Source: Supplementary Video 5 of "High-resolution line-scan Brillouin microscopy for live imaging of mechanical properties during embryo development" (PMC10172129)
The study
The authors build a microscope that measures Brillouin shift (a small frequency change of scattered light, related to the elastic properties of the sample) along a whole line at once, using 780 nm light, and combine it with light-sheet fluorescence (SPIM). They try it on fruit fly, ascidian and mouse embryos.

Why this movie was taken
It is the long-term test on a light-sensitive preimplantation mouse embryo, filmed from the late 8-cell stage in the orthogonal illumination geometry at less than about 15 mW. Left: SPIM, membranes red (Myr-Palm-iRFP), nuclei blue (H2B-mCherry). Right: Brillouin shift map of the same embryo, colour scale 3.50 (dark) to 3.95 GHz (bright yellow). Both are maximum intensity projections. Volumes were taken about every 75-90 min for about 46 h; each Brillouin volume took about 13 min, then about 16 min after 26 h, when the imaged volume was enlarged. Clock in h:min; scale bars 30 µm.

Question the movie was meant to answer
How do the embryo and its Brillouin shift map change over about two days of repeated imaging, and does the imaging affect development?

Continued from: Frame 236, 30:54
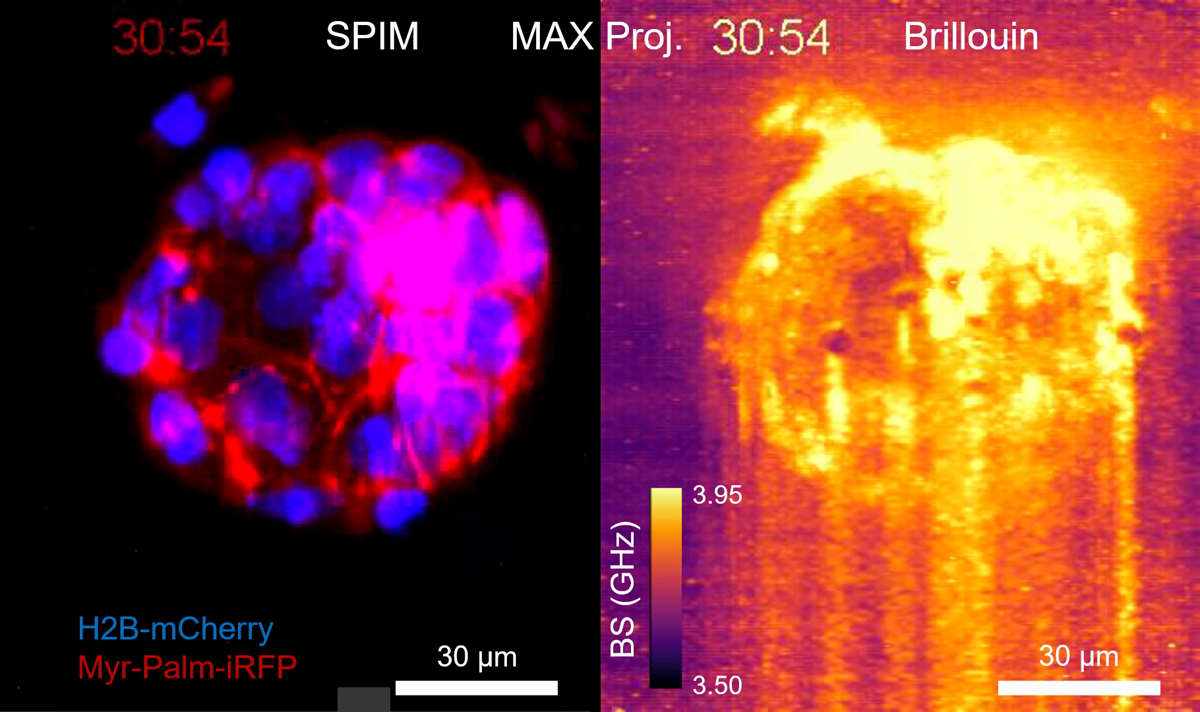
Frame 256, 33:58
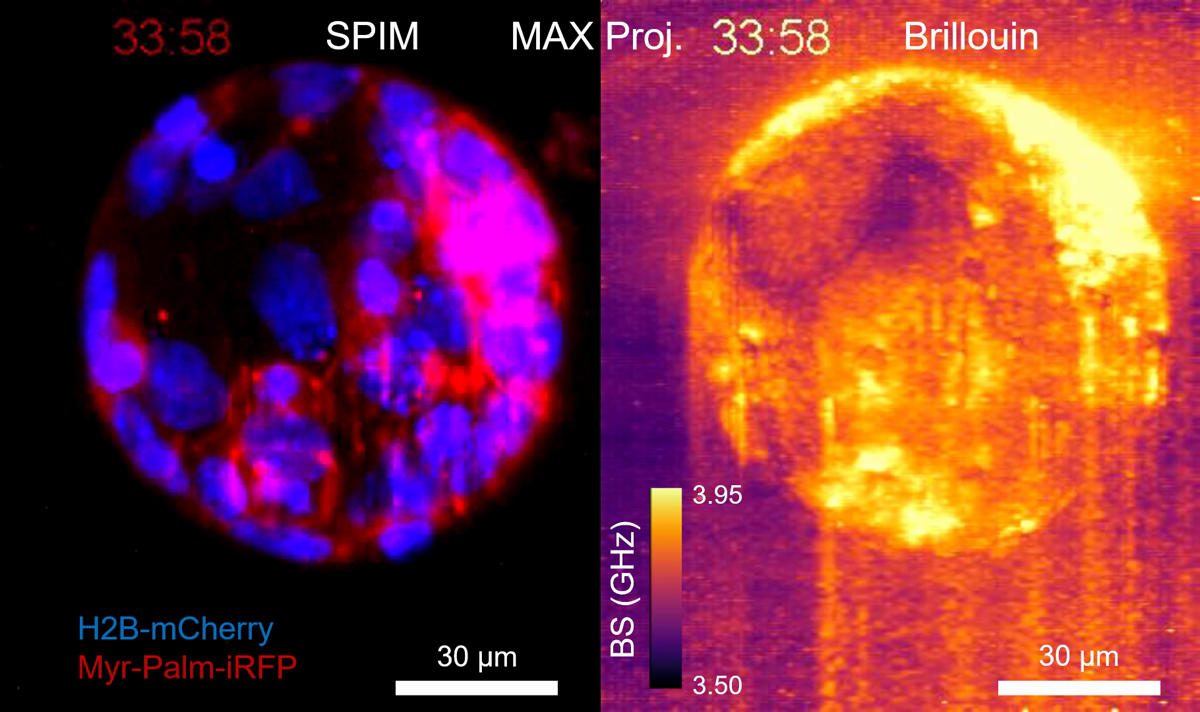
The blastocyst has recovered from its second collapse: its trophectoderm has probably resealed and is refilling the cavity, so the breach was reversible. It rounds out to about 83 µm by 32:26 and reaches about 88-93 µm at 33:58, close to its pre-collapse size. That steady gain in about three hours fits renewed ion pumping and osmotic inflow. The wall nuclei spread apart and flatten along the rim, while the cell mass thins to a cap under its high-shift edge.

The Brillouin map over the cavity darkens again. Relative to the medium, which is brightest at 32:26, the projected cavity has lost about 0.035 GHz since the collapse, as expected if less crowded wall overlies it. A single plane shows the fluid itself staying near the medium's value. Recoil and crowding plus baseline drift explain the earlier rise, with no sign of lasting stiffening.

The dense H2B body stays put while the wall expands to meet it, as expected for debris held beneath the zona. At 32:26, two small round cells beside the cell mass coincide with high-shift spheres that largely fade by 33:58; they may be dense mitotic or dying cells. A large Myr-Palm-iRFP ring at the opposite wall also breaks up, perhaps a rounded cell flattening again, although motion striping obscures its fate.

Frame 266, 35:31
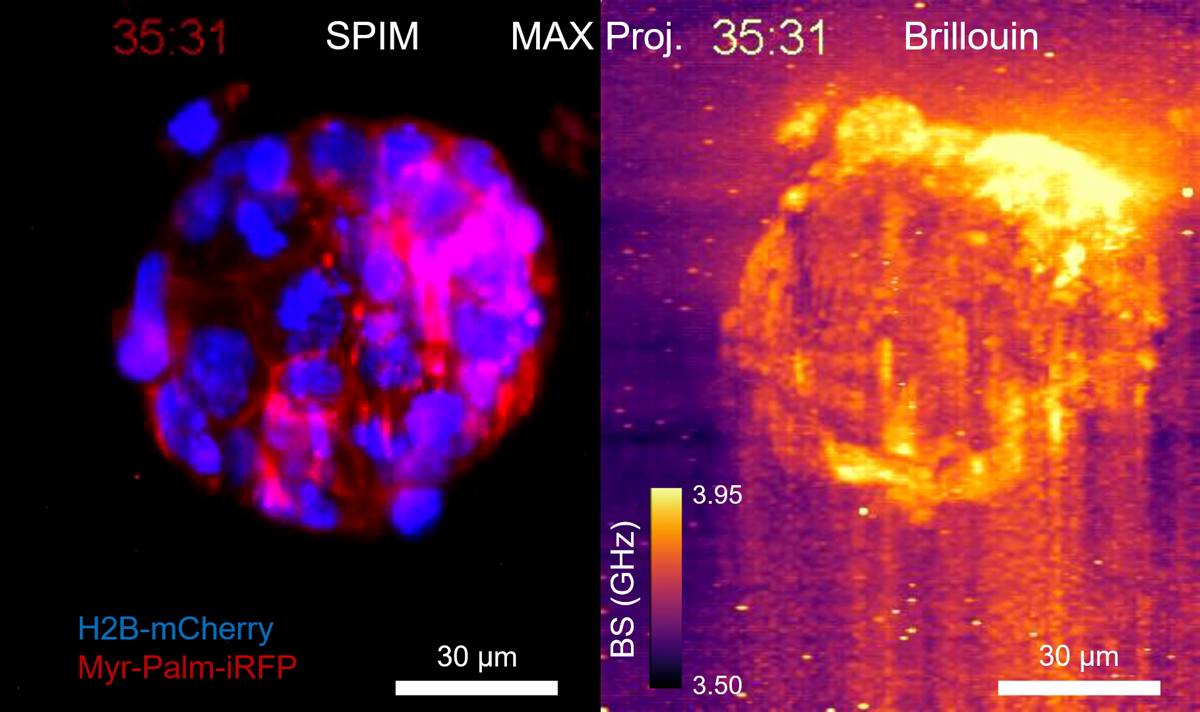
The blastocyst has partly collapsed a third time, so the trophectoderm lost fluid faster than it could pump. Within 93 minutes the embryo shrinks from about 88-92 µm to roughly 77 µm across, about a third or more of its volume if near-spherical. The wall recoils, its outline turns scalloped, and fine Myr-Palm-iRFP contacts reappear across the remaining cavity.

Two cells over the cavity probably entered mitosis: a large pale nucleus is replaced by bright, ragged chromatin resembling prometaphase, and nearby lies a bar-like, metaphase-like mass. This strengthens the link with mitotic rounding, though which came first is unresolved and imaging stress remains possible.

The retreating wall again leaves a dense H2B body behind, matching a small high-shift spot, consistent with debris beneath the zona.

The cavity's low-shift pocket is gone from the projection, although a single plane still shows a fluid cavity near the medium's value. The map does not brighten broadly as at 30:54, but the medium has fallen by about 0.02 GHz, whereas it rose then. Relative to the medium, the cell mass gains about 0.01 GHz, a smaller change in the same direction, which is compatible with crowding. A neighbouring high-shift lobe lacks a clear fluorescent counterpart; it could be a bleb or a cell that moved during the slower Brillouin scan.

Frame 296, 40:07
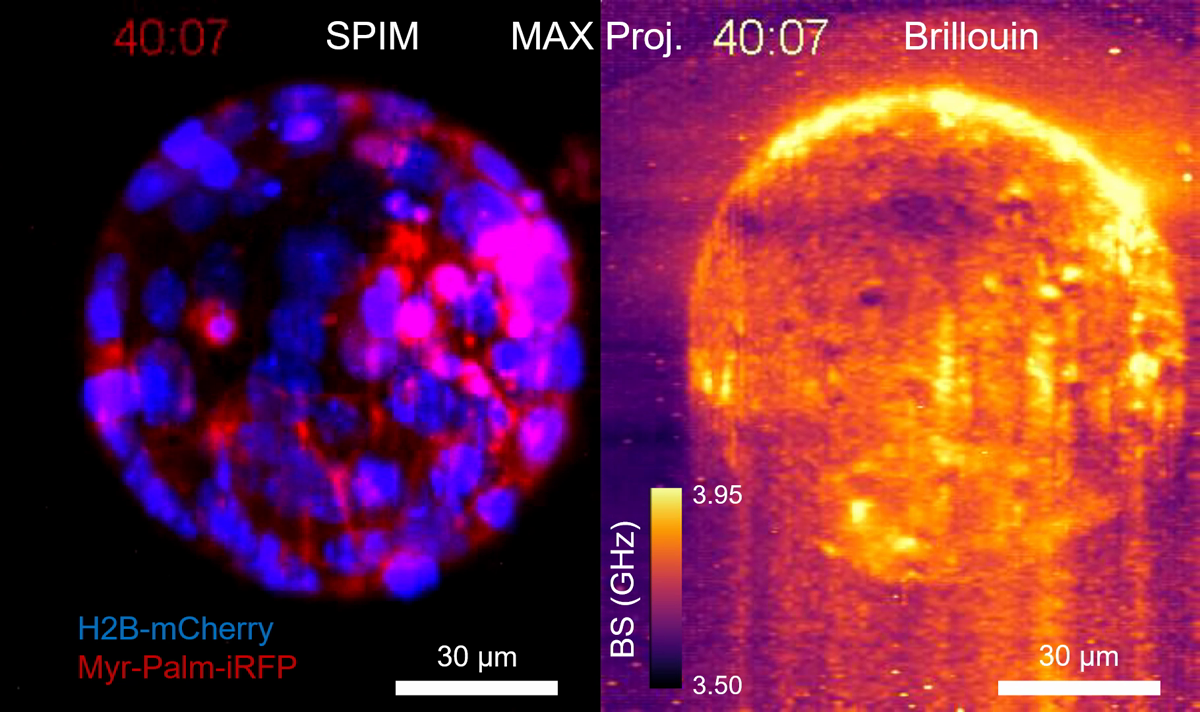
The blastocyst resealed and refilled after its third collapse, but not steadily. It grows from about 77 to 83 µm by 37:03, stalls or slips slightly at 38:35, then reaches about 93-96 µm at 40:07, roughly half again more volume in that last step. Ragged, prometaphase-like chromatin still lies over the cavity at 37:03 and is gone before the fast phase. This fits mitotic leakiness delaying the refill, although renewed pumping alone could explain it. More than about 40 nuclei are now visible, mostly in interphase, so proliferation continues.

Several small, compact H2B bodies with strong Myr-Palm-iRFP now dot the cell mass, and another persists from 38:35 over the cavity. They are probably apoptotic cells; inner cell mass apoptosis is common in normal mouse blastocysts, so it does not prove photodamage. At least one coincides with a high-shift spot.

The high-shift cap and its puzzling lobe flatten into a thin, smooth rim, suggesting the lobe was recoiled wall. A faint low-shift pocket has returned over the cavity.

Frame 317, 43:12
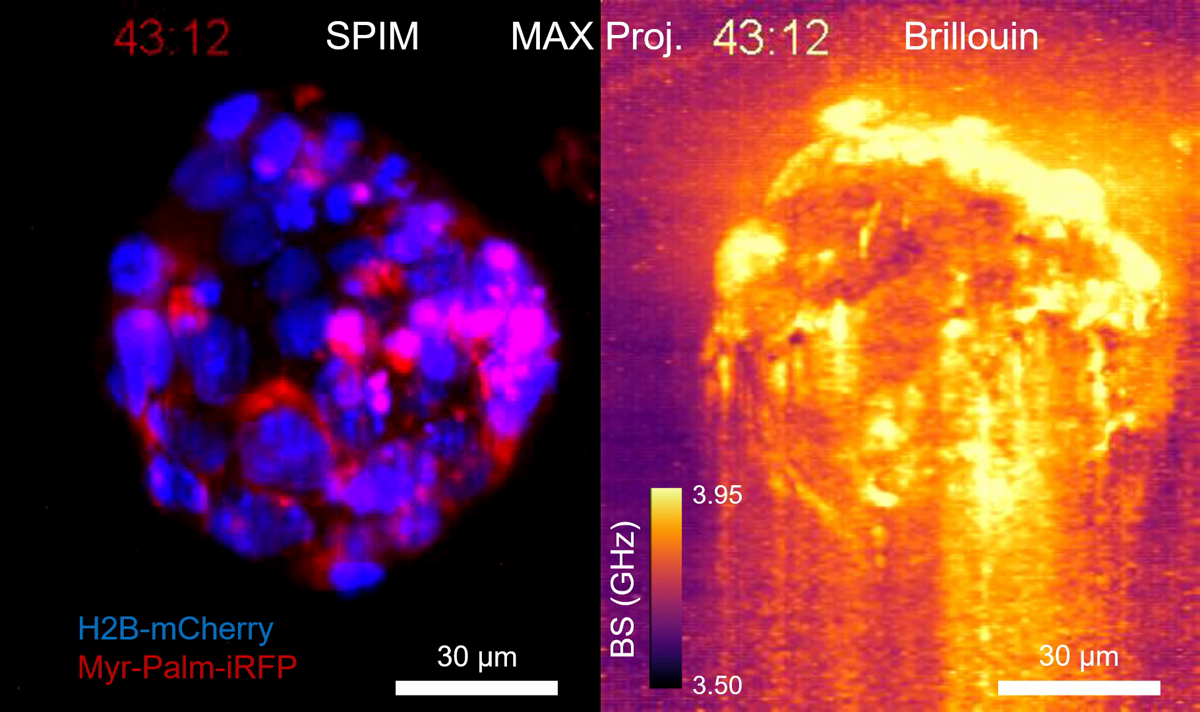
The blastocyst inflates a little further, then partly collapses a fourth time, so its trophectoderm pumps well but holds the seal only intermittently. It reaches about 96-100 µm at 41:40, the largest size so far, and by 43:12 is roughly 83 by 93 µm and angular, a loss of about a third of its volume, mostly cavity fluid.

A bar-like metaphase plate lies over the cavity at 41:40, while the embryo is still inflated; by 43:12 it is gone, and two compact H2B masses nearby are probably its daughters. Here mitosis precedes collapse, which fits rounding weakening junctions, but high pressure and imaging stress remain possible.

The recoiled wall bulges unevenly, and at least two high-shift lobes coincide with protruding wall nuclei, supporting the earlier lobe as recoiled wall. The rim thickens while a low-shift cavity pocket survives, consistent with local cell crowding rather than general stiffening. Probable apoptotic bodies persist in the cell mass.

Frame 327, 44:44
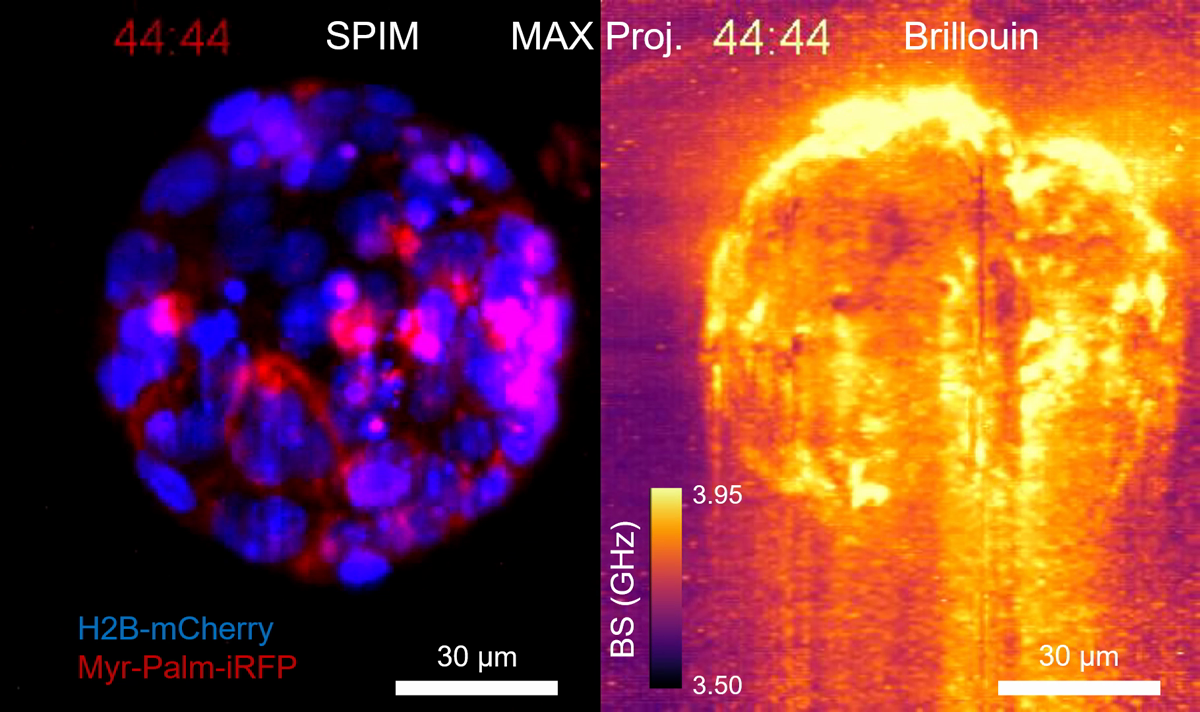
The blastocyst recovers from its fourth collapse: the trophectoderm has resealed enough to retain fluid and round out its angular wall, widening from about 83 to 87 µm along its shorter axis while the longer stays near 93 µm. Ion pumping and osmotic inflow probably drive this refill too, but it is still below the 41:40 peak.

A bright, ragged H2B mass over the cavity is probably another cell in prometaphase, so refilling can proceed alongside mitosis. The probable daughter masses of 43:12 are no longer distinct as condensed figures, consistent with decondensation. Beside the cell mass, a cluster of tiny H2B bodies suggests a fragmenting apoptotic nucleus. Growth and scattered death continue together; without an unimaged control, photodamage remains unresolved.

The protruding high-shift lobe on the free wall has flattened into a thinner rim, again supporting recoil. The Brillouin map's new notch has no counterpart in the smooth fluorescent outline, so it may record movement during the slower scan, not a true cleft.

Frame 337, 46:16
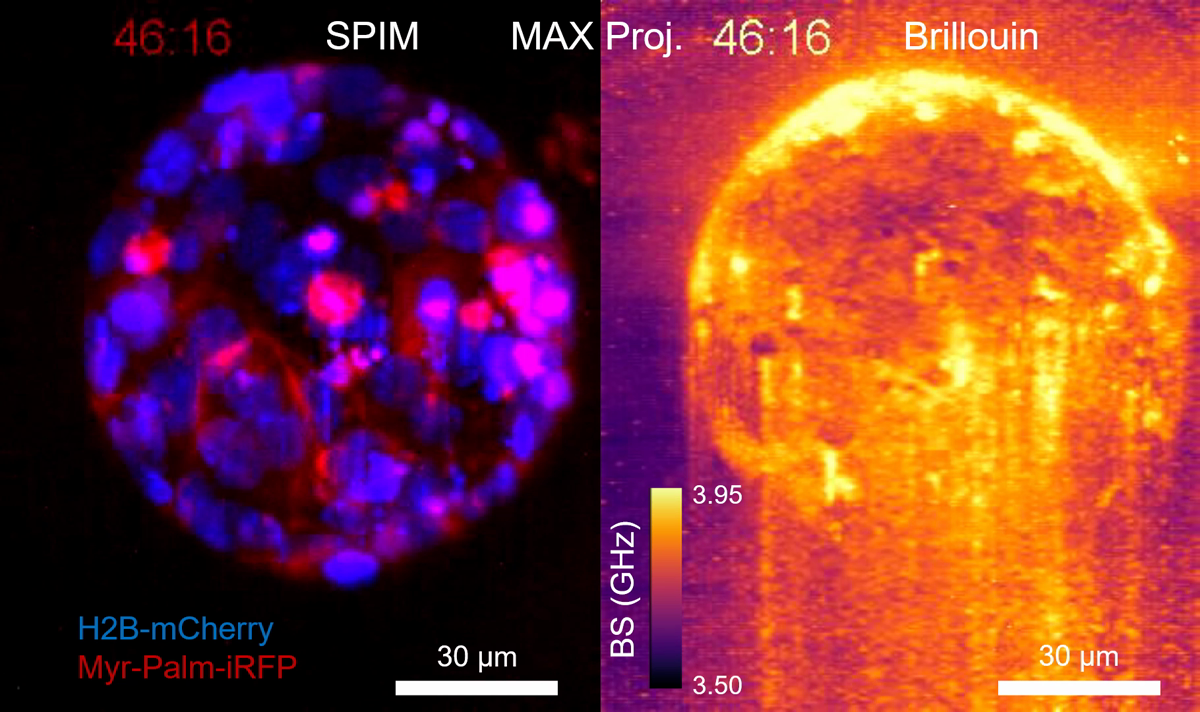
The blastocyst completes its fourth recovery: the trophectoderm has held its seal and kept filling the cavity. The embryo rounds out from about 87 by 93 µm to 91 by 97 µm, perhaps a tenth more volume and close to its 41:40 peak. As the wall stretches, its high-shift edge thins into a smooth arc around a broader low-shift cavity, again fitting recoil and crowding, not lasting stiffening. The notch has vanished, consistent with a scan-time movement artefact, although a brief real indentation remains possible.

The ragged, prometaphase-like chromatin is gone, so that cell probably left mitosis, but I cannot identify its daughters. The fragmented H2B bodies persist beside a compact, round, strongly Myr-Palm-iRFP-positive cell, supporting apoptosis there. A large Myr-Palm-iRFP-outlined compartment, recognisable since 40:07, holds nuclear signal up to about 20 µm across, roughly twice its neighbours; it could be a polyploid or multinucleate cell after failed cytokinesis, or several overlapping nuclei.

Over two days, the already compacted embryo has divided, cavitated and refilled after each collapse. Imaging therefore did not block development, but without an unimaged control, its contribution to the collapses and cell death remains unknown.

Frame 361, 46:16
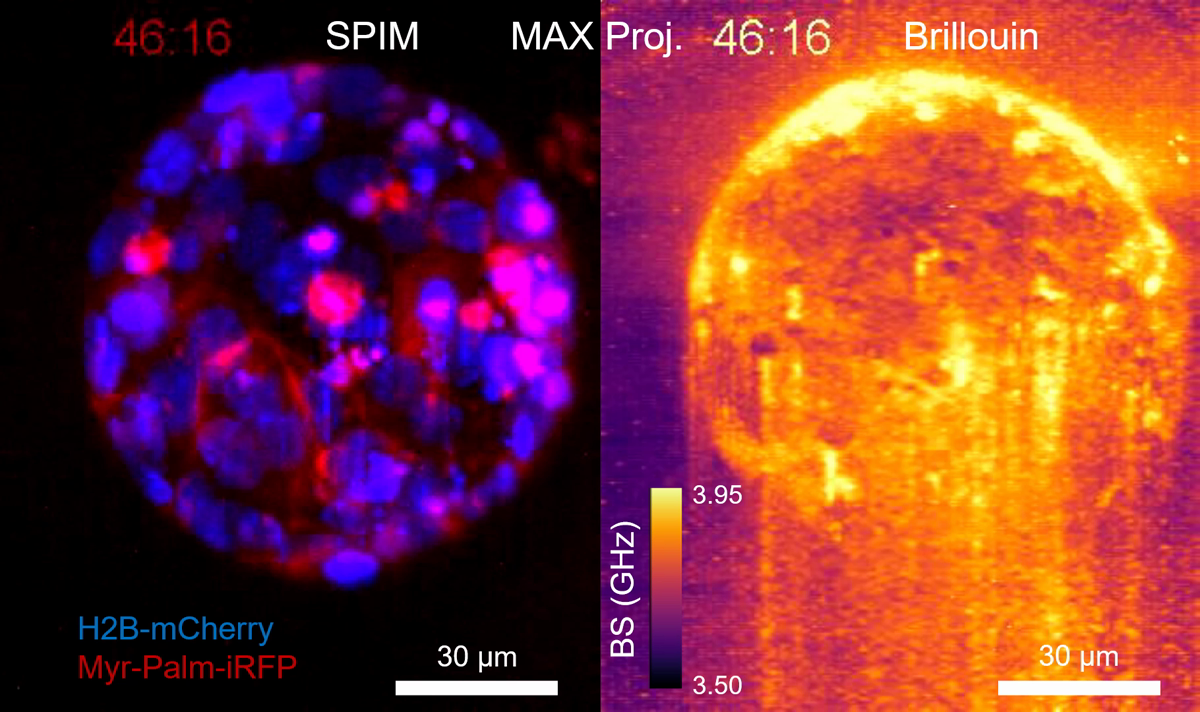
The blastocyst shows no new biology here: the clock stays at 46:16, and every H2B-mCherry nucleus, Myr-Palm-iRFP contact and Brillouin feature is unchanged, so this is the same volume held on screen. No time has passed for the embryo, and this says nothing more about whether the trophectoderm will keep its seal or collapse again.

It ends as an expanded blastocyst with probable apoptotic bodies. The last volume therefore supports continued development under imaging, but cannot show whether the embryo would hatch or implant normally.

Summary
A preimplantation mouse embryo divides without much growth. Its outer trophectoderm seals the surface and pumps ions, and water follows to form the blastocoel. At 00:00 this embryo is already compacted, with about 14 H2B-mCherry nuclei. A cell bulges, probably divides, and is largely drawn back in by 06:26. About 25 nuclei are visible by 12:52, when a small fluid pocket probably appears; by 15:27 it is a large blastocoel. The blastocyst collapses by 16:44-18:01, then re-expands to about 80 µm by 21:53.

Three further partial collapses appear at 30:54, 35:31 and 43:12. Each time the wall recoils, then refills, probably through junction resealing and continued pumping. Cells keep dividing, with nearly 50 nuclei distinguishable at 40:07 and 46:16, a lower limit because many overlap, while small, dense H2B bodies suggest scattered death. At 46:16 the embryo is an expanded blastocyst of about 91 by 97 µm.

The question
The movie answers partly. The Brillouin map changes from a broadly high-shift cell ball (00:00) to a low-shift cavity beside a high-shift cell mass (21:53), and ends with a thin, high-shift rim (40:07, 46:16). Many whole-map changes are baseline drift: the medium itself moves between about 3.58 and 3.67 GHz. It rises by about 0.04-0.05 GHz at 30:54, more than the cell mass gains over it (about 0.025 GHz). In a single plane of this embryo, the larger cavities stay near the medium's value, and typical tissue lies about 0.20-0.26 GHz above it throughout. The lasting changes therefore mostly follow the distribution of cells and fluid; with optical streaks and density effects, they do not establish stiffening or softening.

Imaging did not block division, cavitation or refilling. Whether it caused collapses, death or delay cannot be judged without unimaged siblings, and implantation potential is untested.

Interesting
1. The blastocyst collapses four times, often near mitotic figures; at 41:40 a plate precedes the collapse seen at 43:12. Mitotic rounding may loosen the seal, but pressure or light stress could too. Confidence is low to moderate. Image tight junctions every few minutes, delay mitosis, and compare unimaged siblings.

2. Compact H2B bodies with strong Myr-Palm-iRFP accumulate (40:07, 46:16), some in fragment-like clusters. Apoptosis is likely, with moderate confidence. It is common in normal mouse blastocysts (PMC8085119), so it may be normal culling or photodamage. Use a live caspase reporter, stain for DNA damage and lineage markers, and vary light dose.

3. The high-shift edge thickens with recoil and thins with expansion. Measured against the medium, the cell mass rises by about 0.01-0.03 GHz at each of the last three collapses, so the broad brightening at 30:54, missing at 35:31, was largely drift. Cell crowding probably explains the remainder. Confidence is high for drift, moderate for crowding, low for tension. Deflate and reinflate blastocysts by micropipette, measuring refractive index and cortical tension alongside single-plane Brillouin maps referenced to the medium.

